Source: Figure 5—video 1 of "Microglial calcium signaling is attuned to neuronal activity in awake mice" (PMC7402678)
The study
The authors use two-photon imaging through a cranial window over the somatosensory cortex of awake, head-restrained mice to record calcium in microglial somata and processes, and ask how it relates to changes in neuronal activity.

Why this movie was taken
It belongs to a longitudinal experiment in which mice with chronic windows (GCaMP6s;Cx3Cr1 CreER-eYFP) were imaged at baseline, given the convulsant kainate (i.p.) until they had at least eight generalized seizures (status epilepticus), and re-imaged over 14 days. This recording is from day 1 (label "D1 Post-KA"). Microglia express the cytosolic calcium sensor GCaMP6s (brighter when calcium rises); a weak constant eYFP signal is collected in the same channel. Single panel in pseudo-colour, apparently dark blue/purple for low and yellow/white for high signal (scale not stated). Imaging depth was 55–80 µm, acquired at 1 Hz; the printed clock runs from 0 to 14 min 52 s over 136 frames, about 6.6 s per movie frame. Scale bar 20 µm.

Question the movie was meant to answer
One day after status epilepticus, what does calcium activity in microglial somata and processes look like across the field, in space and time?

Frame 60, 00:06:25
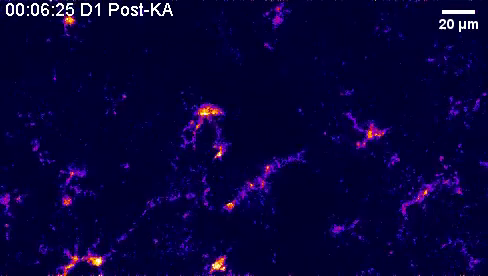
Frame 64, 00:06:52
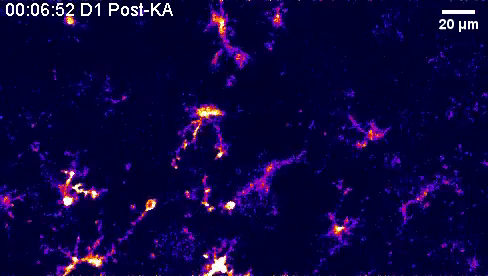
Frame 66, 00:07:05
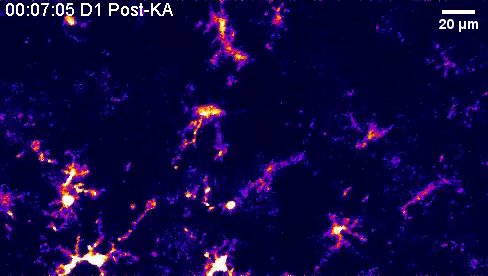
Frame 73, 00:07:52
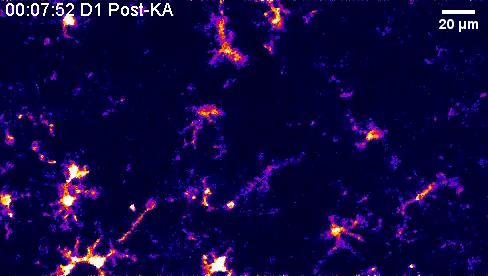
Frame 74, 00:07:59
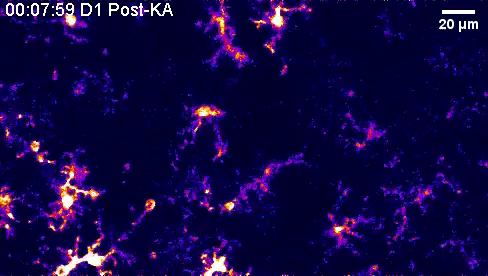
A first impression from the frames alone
Slow, distance-ordered recruitment of about ten microglial cells or cell parts. Seen: after mostly isolated flashes, GCaMP6s rises appear at the centre at about 6:05-6:25, reach cells 40-100 µm away by 6:39-6:59 and cells about 120-150 µm away by 7:32, roughly 2 µm/s. Several then stay high for minutes. Known: cortical microglia usually signal in isolated processes, and wave-like microglial calcium has been reported under bicuculline. Inference: a diffusing messenger such as ATP or UDP, a relay through microglia or astrocytes, or a slow wave in the tissue. It is much slower than a typical millimetres-per-minute spreading depolarization, and a staggered response to one shared trigger is also possible.

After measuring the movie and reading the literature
Slow microglial calcium wave, already named by authors
In one recording made one day after prolonged seizures, a minutes-long calcium rise moved roughly outward, at an apparent 1.4-3.4 µm per second, through about a dozen brain immune cells or cell parts but left five of six measured regions on the right unrecruited; the authors already present it as a spreading calcium wave.

What could not be tested comes first: messenger, relay, true origin and axial motion. This file has no sensor, blocker, neuronal, astrocytic or constant-fluorophore channel, and it samples every 6.6 s.

The event itself is real. After about six minutes of mostly isolated flashes, 17 of 22 regions brighten in a staggered sequence over about 80 s, many for minutes. The image does not shift sideways.

Among 11-12 responding cells or parts, onset is correlated with distance from the earliest one (rho 0.74-0.76, p about 0.006-0.007); a free origin matched in the permutations agrees, and a radial pattern fits better than a straight front. Apparent speed is 2.5-3.4 µm/s across thresholds, or 1.35 with the regression reversed, so the reader's 2 µm/s is fair. Steady advance and diffusion fit equally.

Several measurements go against a simple expanding cloud. Five of six right-hand regions are not recruited, including a stellate cell nearer the origin than responding left cells, although it and a right process rise by 1.2-1.5 SD. Non-responders were not in the order test. The dots and bottom-centre cell near the bulb start after the more distant arch; the bulb flashes early but brightens steadily only late; the second top soma is late. A later event lights left-hand regions almost together and skips the lower-left cell. Staggered responses to one trigger therefore remain a serious rival.

The three other movies show no comparable wave; the second day-1 kainate movie has only a local rise. So this is one event in one animal, and nothing is claimed for microglia after seizures in general.

The source paper already reports it: the movie title, Results and Figure 5D call this event a spreading wave and show staggered starts, and Methods handle such waves. An author-response image marks one inactive cell where my right-hand stellate cell lies, active on another day, and counts other right-hand cells as active at some point. Figure 5 supplements 1 and 2 were known only by legend.

Field-crossing microglial waves were described before under LPS with laser injury or bicuculline; waves in cultured BV-2 microglia run at about 10 µm/s. Liu 2021 and Umpierre 2024 could not be opened, so novelty of the speed is uncertain.

Best reading: a spreading extracellular signal, about even odds. What remains new is a modest measurement of a published event. The next step is onset-distance fitting on the native 1 Hz stacks of every wave, non-responders included.

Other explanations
1. Staggered responses to one shared trigger (seizure, arousal, noradrenaline) without spatial spread. 0.25. For: exceptions in near-field order, late top soma, right-hand non-responders, a nearly simultaneous late left-hand event. Against: order beyond chance among responders.
2. Relay through astrocytes or neurons with microglia following: not separable here, included in the 0.5 above. Astrocytic waves are usually faster (background knowledge, not checked).
3. Spreading depolarization passing directly. 0.05. At 2-5 mm/min, about 33-83 µm/s, it would cross this roughly 300 µm field in under 10 s, against about 70-80 s; planar fit is poor. A delayed response to one is not excluded.
4. Axial motion or display artefact. 0.05. Against: staggered whole-arbor onsets, steady right-hand cells, no lateral shift, and the paper's own heat map. Slow axial drift is not excluded without a constant channel.
5. Photodamage or local injury. 0.05. For: the central bulb flashes first. Against: no lesion or converging processes noticed by eye; not measured.
Undecided or mixed: 0.1.

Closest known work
Nearest: PMC7402678, the source (Figure 5 and passages opened): same event, called a spreading wave. Left as new: only an apparent speed, an onset-distance correlation and the right-hand gap, from one event.
PMC4424843 (opened, Pozner 2015): microglial calcium waves traversing the field in LPS-primed mice after laser injury (3 of 23 sessions) or with bicuculline (9 of 19); some confined. Same kind of event; acute drug and injury, often with brain motion; no speed in the passages read.
PMC5713335 (opened): reviews those waves; spreading depolarization 2-5 mm/min.
PMC5553643 (opened): purinergic waves in cultured BV-2 microglia, 10.4 µm/s; mechanical trigger, faster.
PMC12772526 (opened, 2026): propagation within single microglia; says wave-like patterns have yet to be comprehensively quantified.
PMC13171100 (opened): synchronised calcium in meningeal macrophages.
PMC9259539 (opened): cites Liu 2021 on microglial calcium waves in stroke.
PMC11880064 (opened): review citing Umpierre 2024 on P2Y6 calcium in epileptogenesis.
PMC7770090 (Liu 2021) and PMC11189754 (Umpierre 2024): tried, not in the open collection; either may already give speed or mechanism.

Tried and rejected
Lateral drift, display or saturation artefact and a planar front (R2 0.35 against 0.64) were tested and disfavoured. Separating a linear front from diffusion was tried and failed. The active-tile measure on the other three movies finds the main wave, its late event and the rise in the second kainate movie, so the flat isoflurane trace is informative. The jump in the DREADD movie is a session cut. Display scales differ between movies, so rates were not compared. Not run: an order test including non-responders, a tile test clustered by cell, and onset-distance fits in other movies.

